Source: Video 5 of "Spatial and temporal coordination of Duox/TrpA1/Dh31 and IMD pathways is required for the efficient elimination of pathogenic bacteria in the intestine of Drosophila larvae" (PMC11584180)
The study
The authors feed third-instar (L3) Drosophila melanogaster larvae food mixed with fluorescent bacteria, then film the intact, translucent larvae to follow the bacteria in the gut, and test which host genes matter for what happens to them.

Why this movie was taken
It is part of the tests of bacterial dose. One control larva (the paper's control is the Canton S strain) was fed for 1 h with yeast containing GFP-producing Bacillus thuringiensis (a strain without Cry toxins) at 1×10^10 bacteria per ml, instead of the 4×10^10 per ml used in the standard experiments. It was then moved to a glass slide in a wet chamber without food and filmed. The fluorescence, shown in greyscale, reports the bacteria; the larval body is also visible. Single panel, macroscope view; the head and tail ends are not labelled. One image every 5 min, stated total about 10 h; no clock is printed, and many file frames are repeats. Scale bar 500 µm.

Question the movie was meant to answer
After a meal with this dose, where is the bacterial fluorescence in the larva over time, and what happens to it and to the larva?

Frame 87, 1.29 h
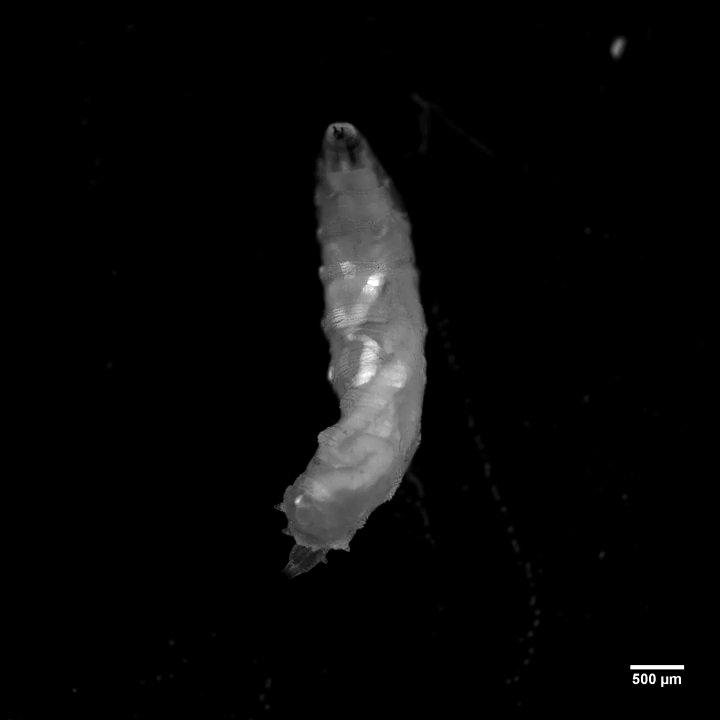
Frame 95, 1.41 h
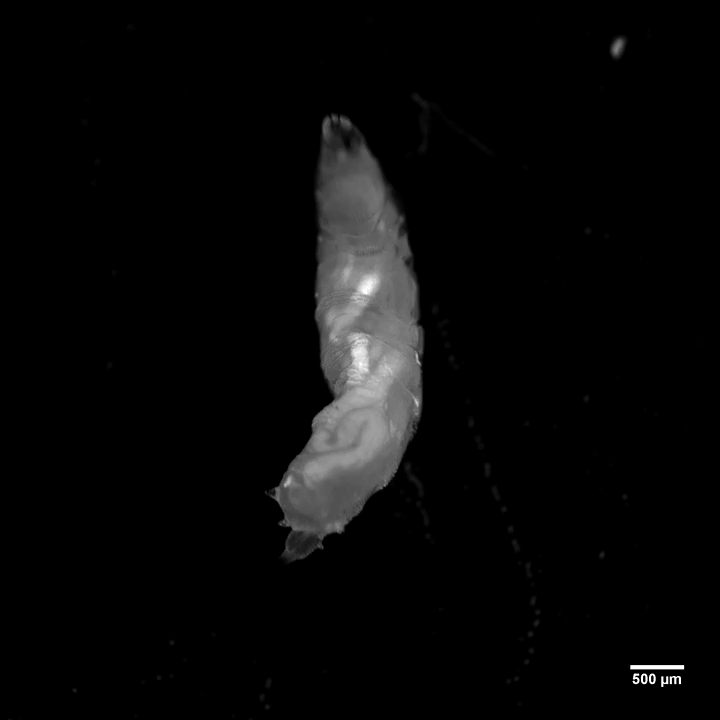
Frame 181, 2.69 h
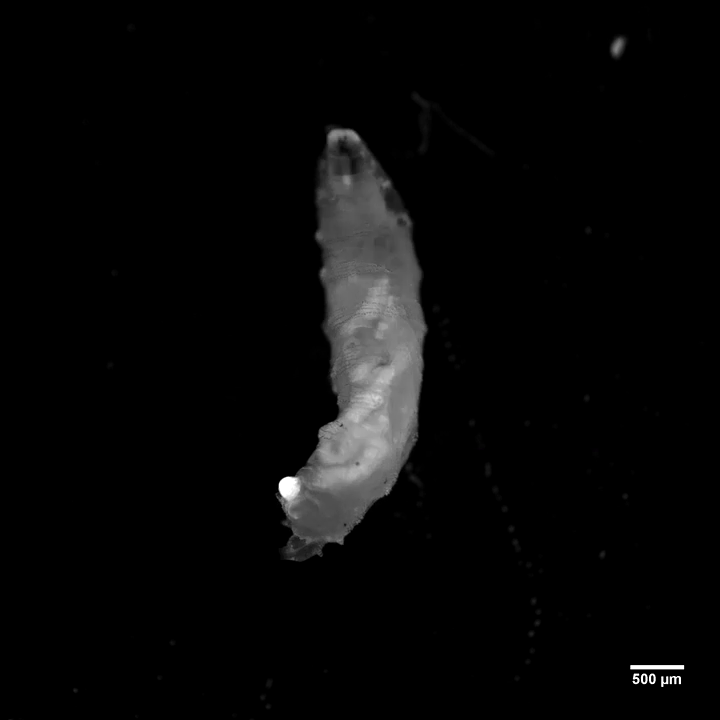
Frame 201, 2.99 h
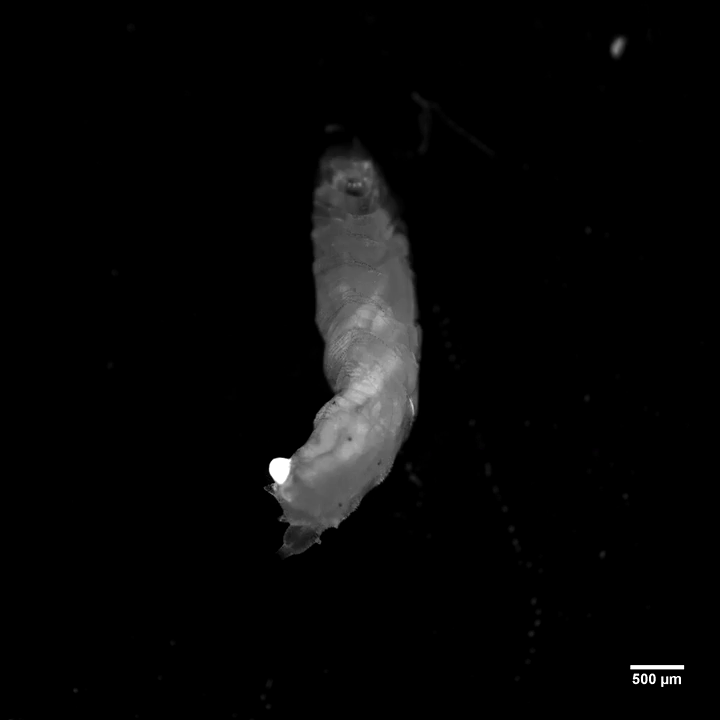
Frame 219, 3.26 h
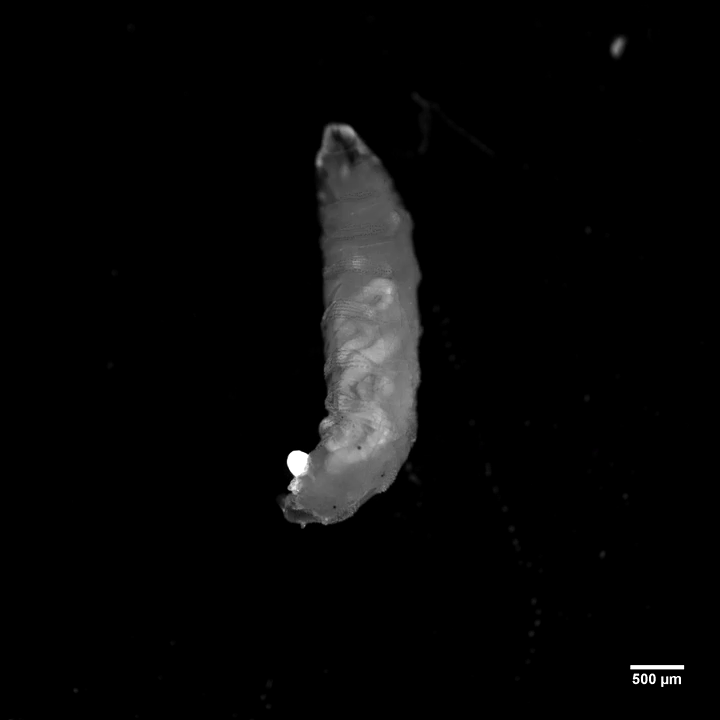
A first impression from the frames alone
The retained load is let go within about half an hour, nearly in step at distant gut sites, together with expulsion at the tail. Seen: after about two hours of stable retention, the anterior loop dims from about 2.2 h, the bar behind it gives way after 2.25 h, the next loop brightens, and the drop bulges out at 2.31 h. The tail spot had already saturated by about 1.8 h. Known: gut muscle is under neural and enteroendocrine control. Inference: release may be a gut-wide motor event, and emptying of the hindgut might relieve back-pressure or trigger release upstream. The head is extended at 2.28 h and strongly withdrawn at 2.56 h, so body-wall compression may also contribute. The five-minute interval leaves the causal order open.

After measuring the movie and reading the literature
Gut loops empty in sequence as faeces emerge
In one larva fed a low dose of bacteria, two bright midgut loops that had held their contents for about two hours emptied one after the other within about 40 minutes, front first, and the second began to empty as a very bright drop came out at the tail; ordinary gut transit overlapping with routine defecation can explain this, but the cause was not tested.

The cause was not tested. That would need gut-muscle imaging at seconds in many larvae at this dose; here there is one larva, one event, and images minutes apart.

What is seen: after a low-dose meal, two midgut loops stay bright for about two hours, and even brighten. Then both dim, front first. The anterior loop has its midpoint at 2.19 h [2.13-2.27], the bar behind it at 2.49 h [2.37-2.64]. As the bar fades, the adjacent loop becomes the brighter of the two without gaining much itself. This points to contents moving backwards. Tissue dims about 10%, the anterior loop about 29% and the bar about 19%, so focus or bleaching alone is a poor account, though depth was not measured.

A tail spot is visible from about 1.3 h, and the posterior coil brightens at about 1.73 h, both before the loops dim. The spot swells at 2.31 h, is an external drop by 2.37 h and grows to about 3.4-3.5 h. The first expelled material was therefore most likely older than the load released at 2.2 h (inference); a bolus crossing between images is not excluded.

The observation is real in its parts, but 'nearly in step' fits only the bar. One of the two loops shares its onset image with the drop (2.37 h); the other was half dimmed when drop area was under 1% of its peak. That speaks against hindgut emptying as the trigger. Evidence for coupling: bar and drop changes correlate at -0.36 during the event. Evidence against: the correlation is not significant at 3-5 h, reverses at 5-10 h, and is zero for the anterior loop. Body length tracks neither drop nor loops.

Of five other movies opened, two can test the pairing and neither clearly repeats it. With L. plantarum the anterior ring is largely dimmed by frame 25 and the tail lights from about frame 71, though the last of the ring goes at about that time. With dextran, release fills the coil with no expelled drop seen, but a faint green tail spot appears later.

The best account, about 70%, is ordinary backward transit overlapping with routine defecation. Larvae defecate every 38 s, and a valve-like midgut junction is known. The paper states posterior transit and excretion for this video; no figure viewed shows this larva. What is left as new is timing in one animal. About 155 images at 5 min imply 12.9 h rather than 10 h, so durations may be longer.

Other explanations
(1) A gut-wide motor or hormonal event linking release and expulsion, about 0.15. For: bar and drop onsets coincide, short-term changes correlate, late coincidence in V4. Against: anterior loop starts earlier, coil and tail change earlier still, no expelled drop at release in V3, correlation fades and then reverses.
(2) Hindgut emptying triggers upstream release, about 0.03. Against: the anterior loop is half dimmed when drop area is under 1% of peak. Small losses from the anus between images cannot be excluded.
(3) Body-wall compression drives both, about 0.05. Body length does not correlate with drop (0.10), anterior loop (0.08) or bar (-0.21, p 0.13). Brief contractions between images are not excluded.
(4) Loops move deeper, focus or bleaching as the whole cause, about 0.05. Tissue falls about 10% (88 to 79) while the anterior loop falls about 29% (219 to 156), but the bar falls only 19% (226 to 184) and loops fold between images, so depth was not independently measured.
(5) GFP lost by killing in place, as in V2, about 0.02 as the whole cause. It could contribute; not separately tested.

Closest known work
Nearest opened: PMC4244571 (passages): larval defecation by sequential hindgut and anal sphincter contraction every 38 s, with anal sensory feedback. Same: larva, coordinated expulsion. Differs: the passages read do not link it to midgut release. Left as new: only the timing of two midgut loops relative to a fluorescent drop, in one larva.
PMC2933646 (passages): Dh31 cells drive contractions at a valve-like larval midgut junction. Same: gated midgut passage. Differs: local.
PMC6138423 (passages): adult ROS-TrpA1-Dh31 visceral spasms evict bacteria. Same: bacteria-induced motor eviction. Differs: adults, no loop timing.
PMC4699737 (passages): TrpA1-dependent increase of defecation in adults. Differs: adults, rate only.
PMC10245550 (not opened, abstract opening): chick cloacal contractions coupled to hindgut waves. Differs: vertebrate embryo.
PMC11584180 (source, passages): posterior transit and excretion at this dose stated.

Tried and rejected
Broad horizontal body bands were too noisy because the body shortens, so loop-sized regions were used. Whole-body fluorescence was not used as a budget: the drop is clipped at 255. Bar-drop correlation was not taken as proof: one of seven pairs, and the sign reverses after 5 h. Repeated frames rejected as cause: the change spans many distinct images. V4 timing is uncertain (about 67 image changes detected for a stated 10 h), so only frame order is used. My earlier statement that the first expelled material 'cannot' be the released load was too strong and is withdrawn.

